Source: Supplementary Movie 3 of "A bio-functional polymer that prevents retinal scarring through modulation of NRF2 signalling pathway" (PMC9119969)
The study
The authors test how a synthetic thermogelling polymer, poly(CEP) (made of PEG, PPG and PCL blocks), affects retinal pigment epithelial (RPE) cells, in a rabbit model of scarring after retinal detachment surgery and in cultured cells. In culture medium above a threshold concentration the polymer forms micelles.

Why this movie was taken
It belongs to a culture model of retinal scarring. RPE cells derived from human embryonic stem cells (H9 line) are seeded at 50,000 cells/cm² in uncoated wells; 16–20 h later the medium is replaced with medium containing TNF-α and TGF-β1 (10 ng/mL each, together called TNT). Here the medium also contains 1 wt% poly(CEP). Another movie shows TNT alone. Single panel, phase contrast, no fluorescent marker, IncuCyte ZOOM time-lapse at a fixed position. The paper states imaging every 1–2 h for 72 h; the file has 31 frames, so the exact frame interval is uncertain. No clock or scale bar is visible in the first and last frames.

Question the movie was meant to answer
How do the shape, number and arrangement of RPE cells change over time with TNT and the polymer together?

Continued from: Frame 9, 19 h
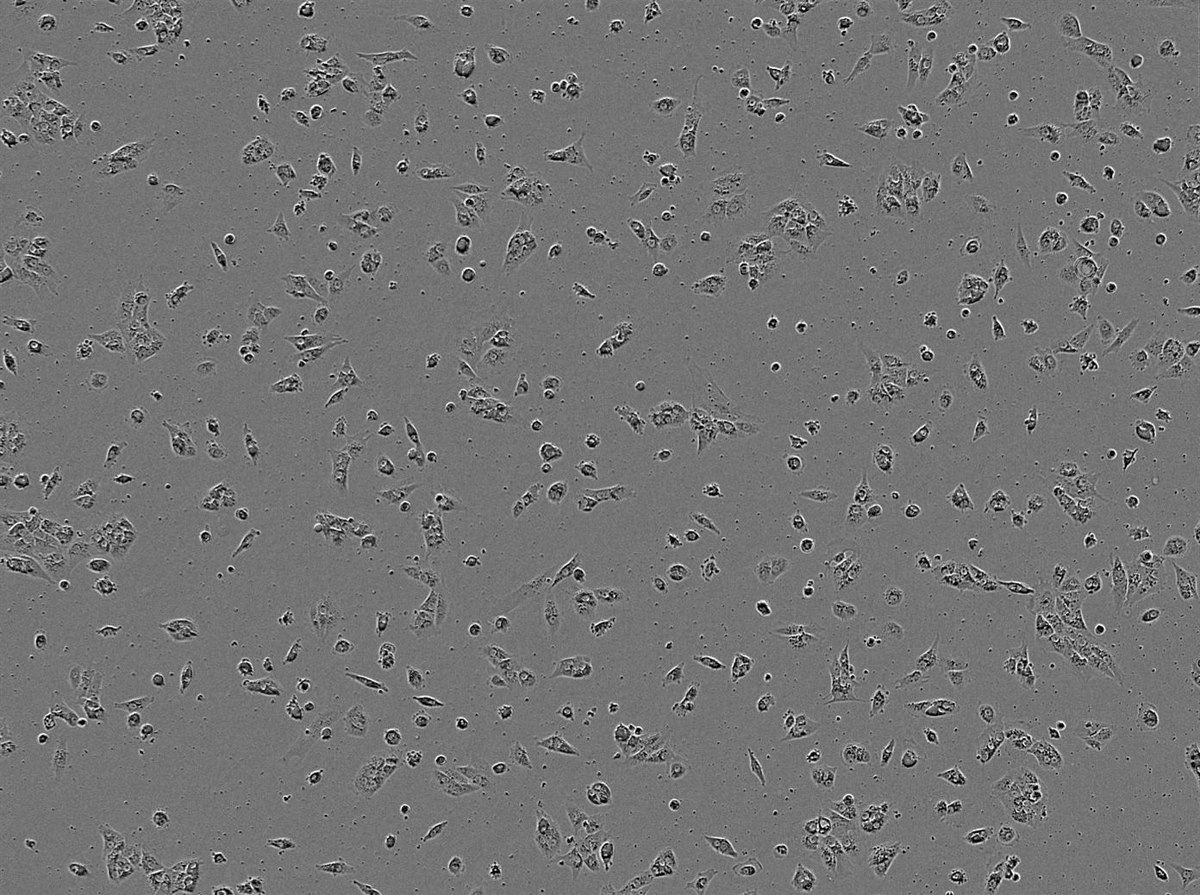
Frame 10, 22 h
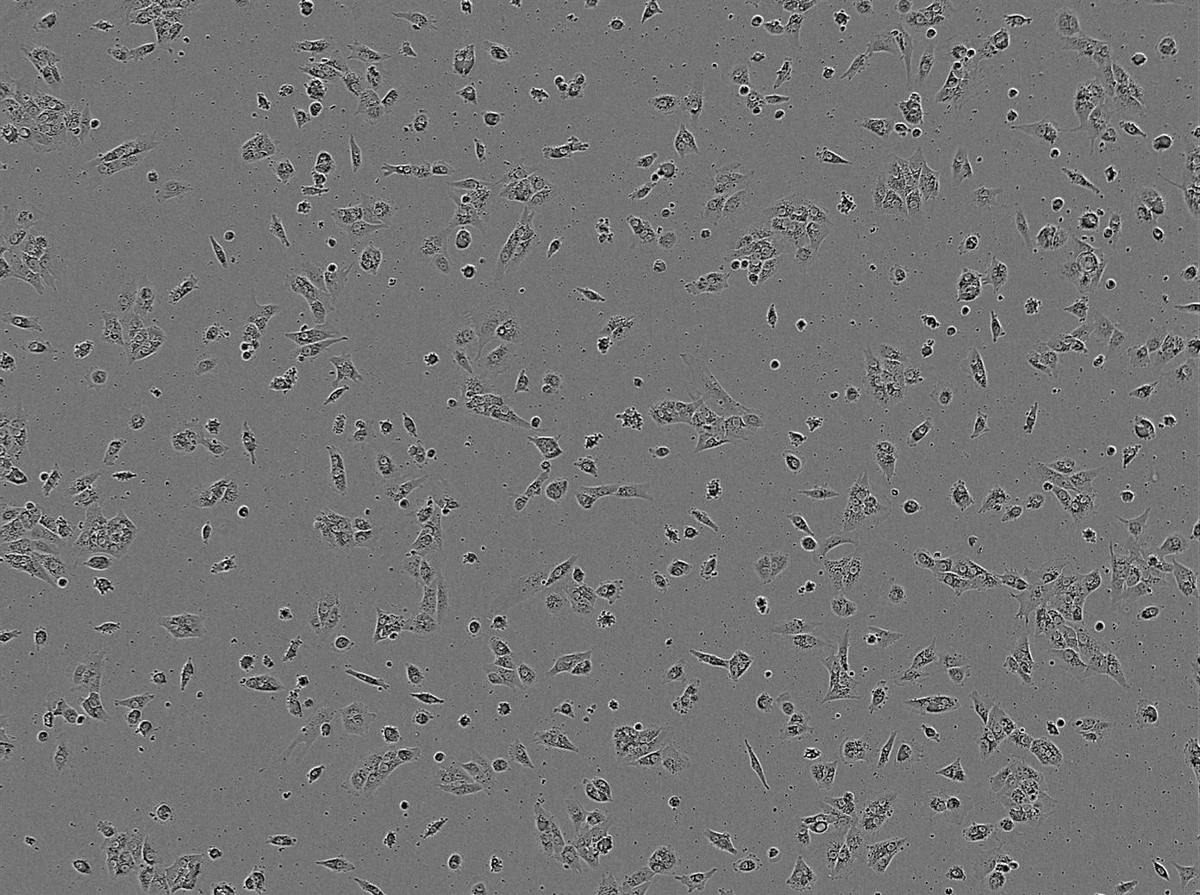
The RPE cells are exchanging neighbours: new contacts form as others open, with the larger islands gaining overall. In the right half, the chain that ended in an angular cell now runs into the large island beside it, making one irregular patch. Elsewhere, a round cell beside a loose pair has flattened and joined it, so late spreaders are still being recruited. Protrusions probably make first contact, and cadherin adhesion then keeps some of the matches.

Against this, a multi-cell island in the left half has partly come apart, its upper cells now clear of the lower ones, and a nearby angular group has pulled in its corners to become compact while touching a neighbour. Contractile tension probably breaks the weaker contacts.

An isolated cell with a one-sided veil has flattened into an oval without travelling, so the polarity I suggested at 19 h did not lead to sustained migration. No clear division appears, and many round cells persist.

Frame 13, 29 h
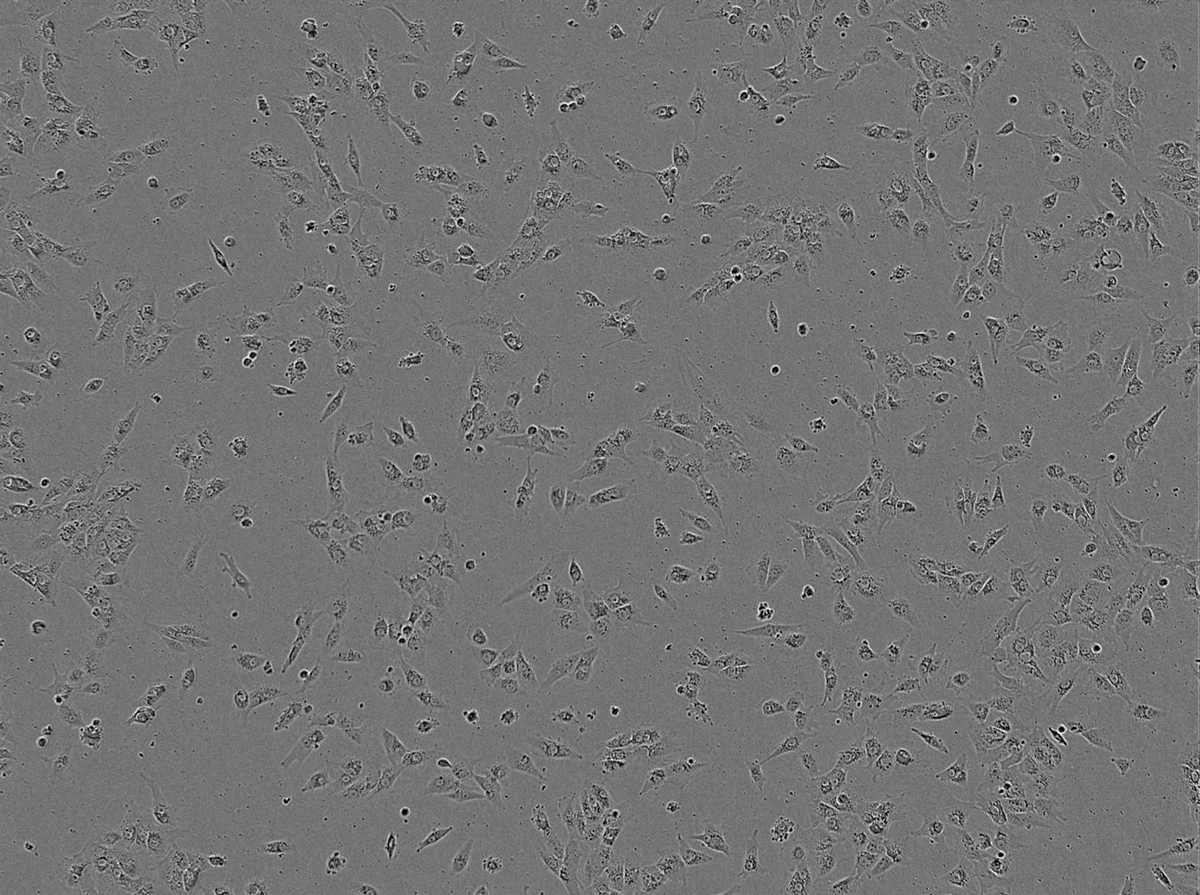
The RPE cells are spreading and lengthening more strongly than before, and they now link separate islands into branching chains across the bare plastic. Near the centre, an elongated pair stretches until it reaches the cluster above, and by 29 h it forms part of one curved chain. A spindle joins a star-shaped neighbour through a thin process, and a compact clump becomes a flat, angular group with long extensions. Actin protrusion probably makes these bridges, with adhesion and tension keeping them taut. Toward the lower right, islands merge into a looser, wider network.

Contact is not only gained: the central island to the right opens, and its lower cells lengthen away from it. After about a day, cytokine-induced gene expression could contribute, so a mesenchymal shift is more plausible but unproven.

Halos weaken widely, partly perhaps through focus, but outlines have also expanded. One broad cell, whose interior already looked two-lobed at 24 h, becomes two narrow neighbours by 29 h. A doublet or binucleate cell separating as it flattens is as likely as a division, and no mitosis is visible. Some round cells persist.

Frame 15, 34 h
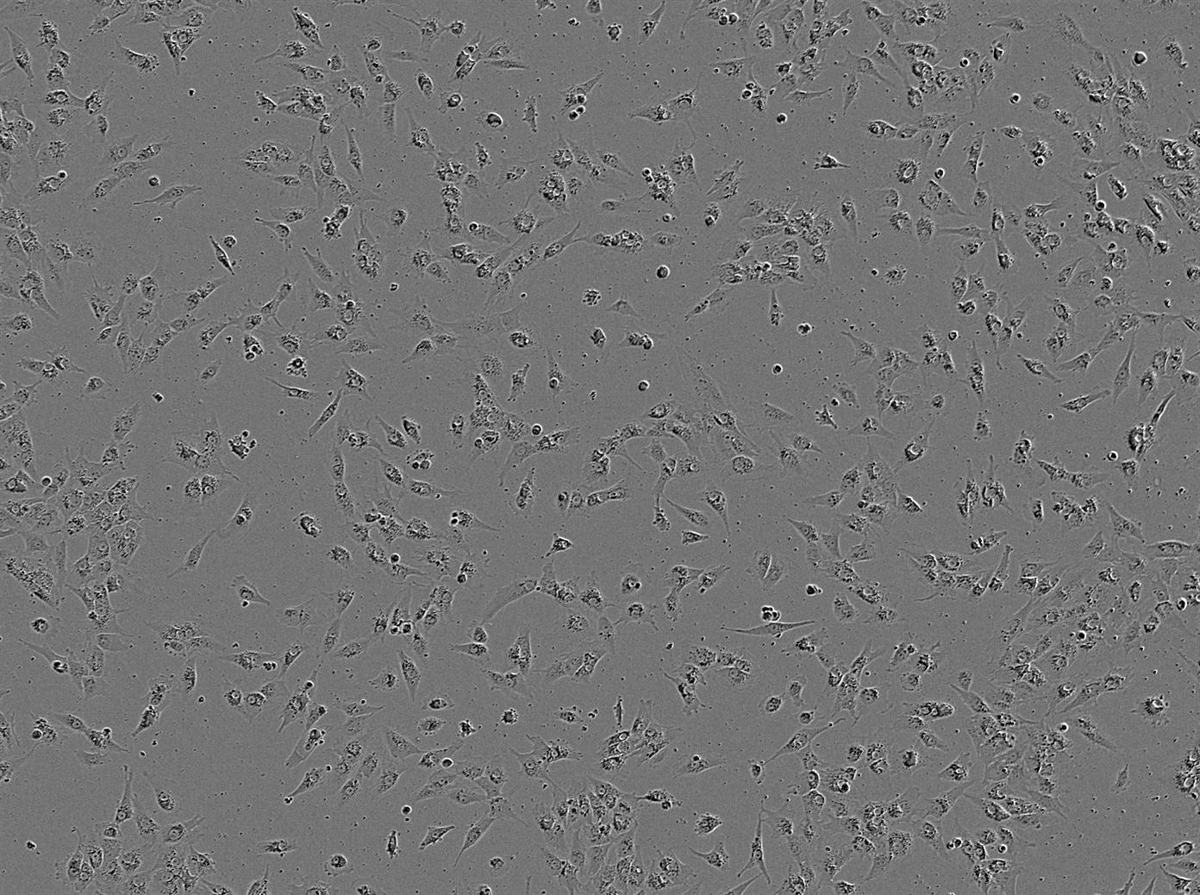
The RPE cells keep spreading, but the bridges between them are proving temporary, so the branching chains I described at 29 h are changing links rather than a stable network. In the right half, a long curved chain that still spans its gap at 31 h has retracted into a compact group by 34 h, and a nearby column thins, then separates into individual cells. Meanwhile, other cells farther right lengthen into spindles and line up end to end. Actomyosin tension probably breaks weak contacts while new protrusions make others.

At the left edge, the large island flattens further into distinct polygonal cells, so close packing persists alongside spindles. One cell carrying a large ring-like compartment still has it prominently at 31 h; by 34 h the cell has spread wider around it and the ring is smaller and faint, as if a vacuole were shrinking while its owner regains grip.

Dark granules now seem gathered around many nuclei, probably partly because margins are thinning, though a focus shift strengthens this relief. I see no clear division, and mesenchymal conversion remains possible but uneven.

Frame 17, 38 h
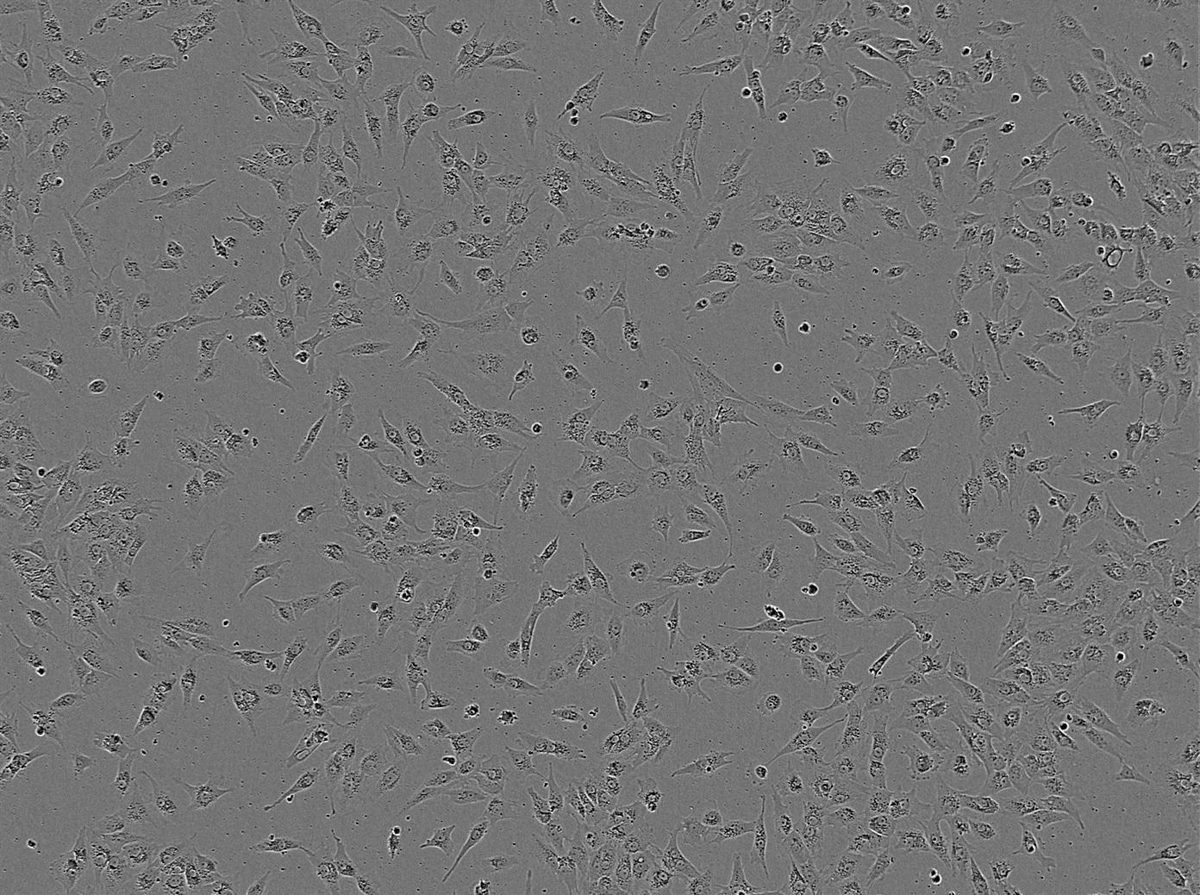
The RPE cells flatten and elongate together, with clumps that had stayed compact now giving way to drawn-out cells. In the upper middle, a refractile cluster loosens by 36 h, and by 38 h long spindles lie nearly parallel there. Near the centre, an upright clump first sends out a process, then stretches into a slanting file of cells that remain in contact. Actin protrusion and stronger substrate adhesion probably outcompete the cortical tension that kept these groups compact, while stress fibres could favour the elongated shape.

Partner exchange continues: one thin cell leaves its granular neighbour by 36 h, and by 38 h it meets a long process from another cell. Links thus re-form within hours, with only short displacements.

More oval nuclei show amid granular cytoplasm, as expected in thinner cells. Spindles at this stage fit cytokine-driven conversion better than early ones did, but polygons and some round cells persist, and I see no clear division.

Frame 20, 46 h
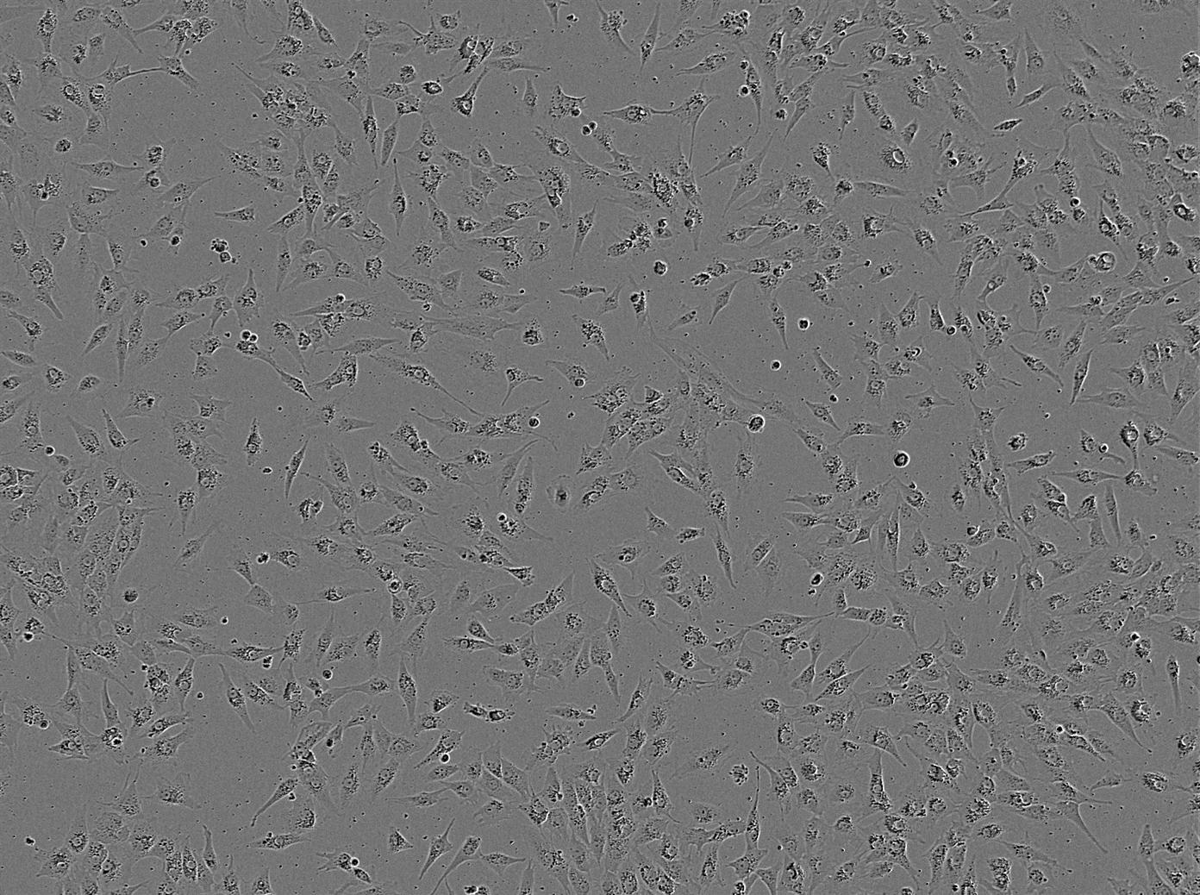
The RPE cells are loosening from packed islands into a more even scatter of flat spindles and polygons. In the upper right, a tightly packed island fans out by 41 h, and by 46 h its members stand largely apart with bare plastic between them. Probably traction on the substrate, and perhaps cytokine-weakened cadherin contacts, now favour dispersal there. Partner exchange continues: nearby, a star-shaped cell and a spindle, separate at 43 h, appear joined end to end by 46 h.

Two cells in the right half that were well spread have rounded into smooth, bright spheres by 46 h. One is already half-rounded at 41 h, and at 43 h thin processes still anchor it. Retraction over some five hours is slow for mitotic rounding, which in most cells takes under an hour, so gradual loss of grip is more likely there; for the other, division, detachment or death all remain possible. A third cell, near the right edge, carries a ring-like compartment that swells until 43 h before the cell rounds up by 46 h, so vacuolation may accompany some of this rounding. The field looks fuller, though spreading also exposes cells once hidden in clumps. Mixed shapes still argue against uniform mesenchymal conversion.

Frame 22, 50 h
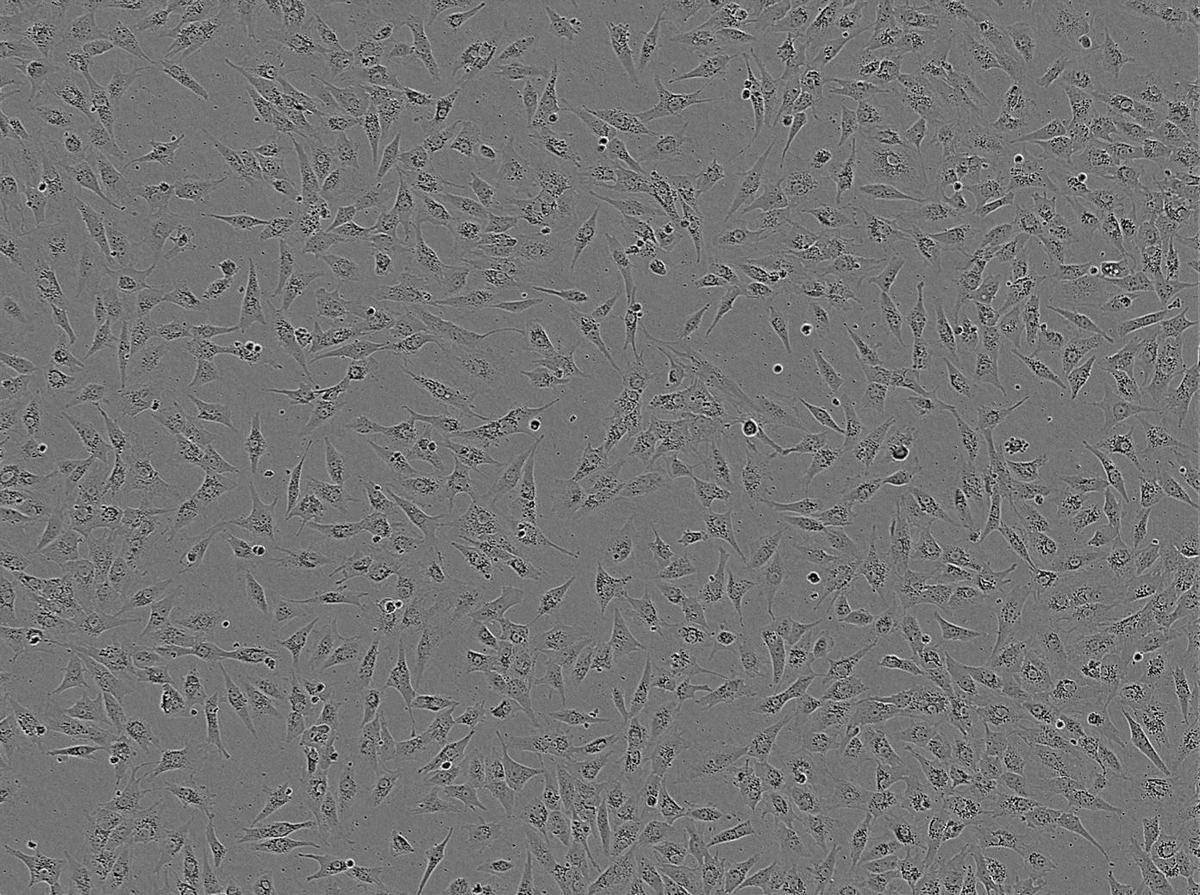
The RPE cells continue to convert tight groups into flat, elongated cells, and they still rearrange without travelling far. In the right half, dark compact cells crowded together at 46 h draw out by 48 h and become several roughly parallel spindles by 50 h. Actin bundles and focal adhesions probably maintain this elongation. Just below, a small, nearly isolated cell extends a process that reaches a long file of cells, so new contacts still form as packing loosens. A packed group near the centre and another at the left edge show that the conversion is not complete.

Rounding has more than one outcome. Near the right edge, a rounded cell with a ring-like centre flattens into a star shape, so it was alive. The two bright spheres seen at 46 h remain round through 50 h without visible daughters, one of them trailing a thin process; that is long for ordinary mitosis, making detachment, death or mitotic arrest likelier. The field looks fuller, but spreading could account for much of that. Spindles and polygons still coexist, so mesenchymal conversion remains plausible but unproven.

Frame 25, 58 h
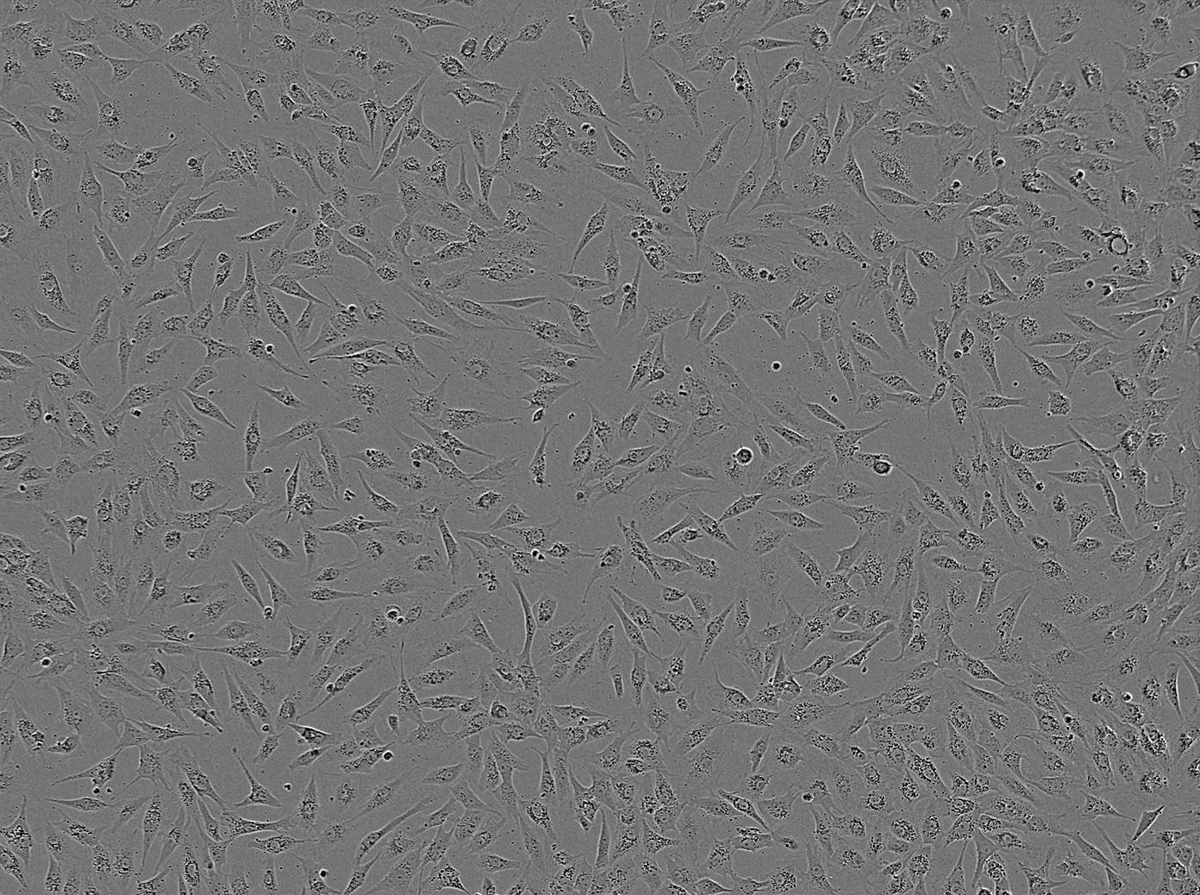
The RPE cells now mainly maintain their spread state and even out their spacing. The packed group near the centre has opened into separate cells, and farther right a thick file has loosened by 53–55 h into several roughly parallel spindles. Substrate traction probably now outweighs cohesion in these groups, while stress fibres help keep cells long. One very broad cell in the upper right barely moves throughout, so dispersal is local and cells differ in how firmly they are anchored.

The two spheres that formed by 46 h are still present. One stays plainly spherical, making ordinary mitosis still less likely. The other keeps a round body but at 53 h has granular cytoplasm around it, and is compact with a thin tail by 58 h, without clear daughters. It may be a cell partly re-spreading around a vacuole or engulfed body, or a loosely attached sphere resting on a flat neighbour. Another large ring appears at the margin of a granular cell near the right edge at 58 h, probably a vacuole or bleb.

The population has reached neither a continuous epithelium nor uniform spindles, and no clear contractile aggregate has formed.

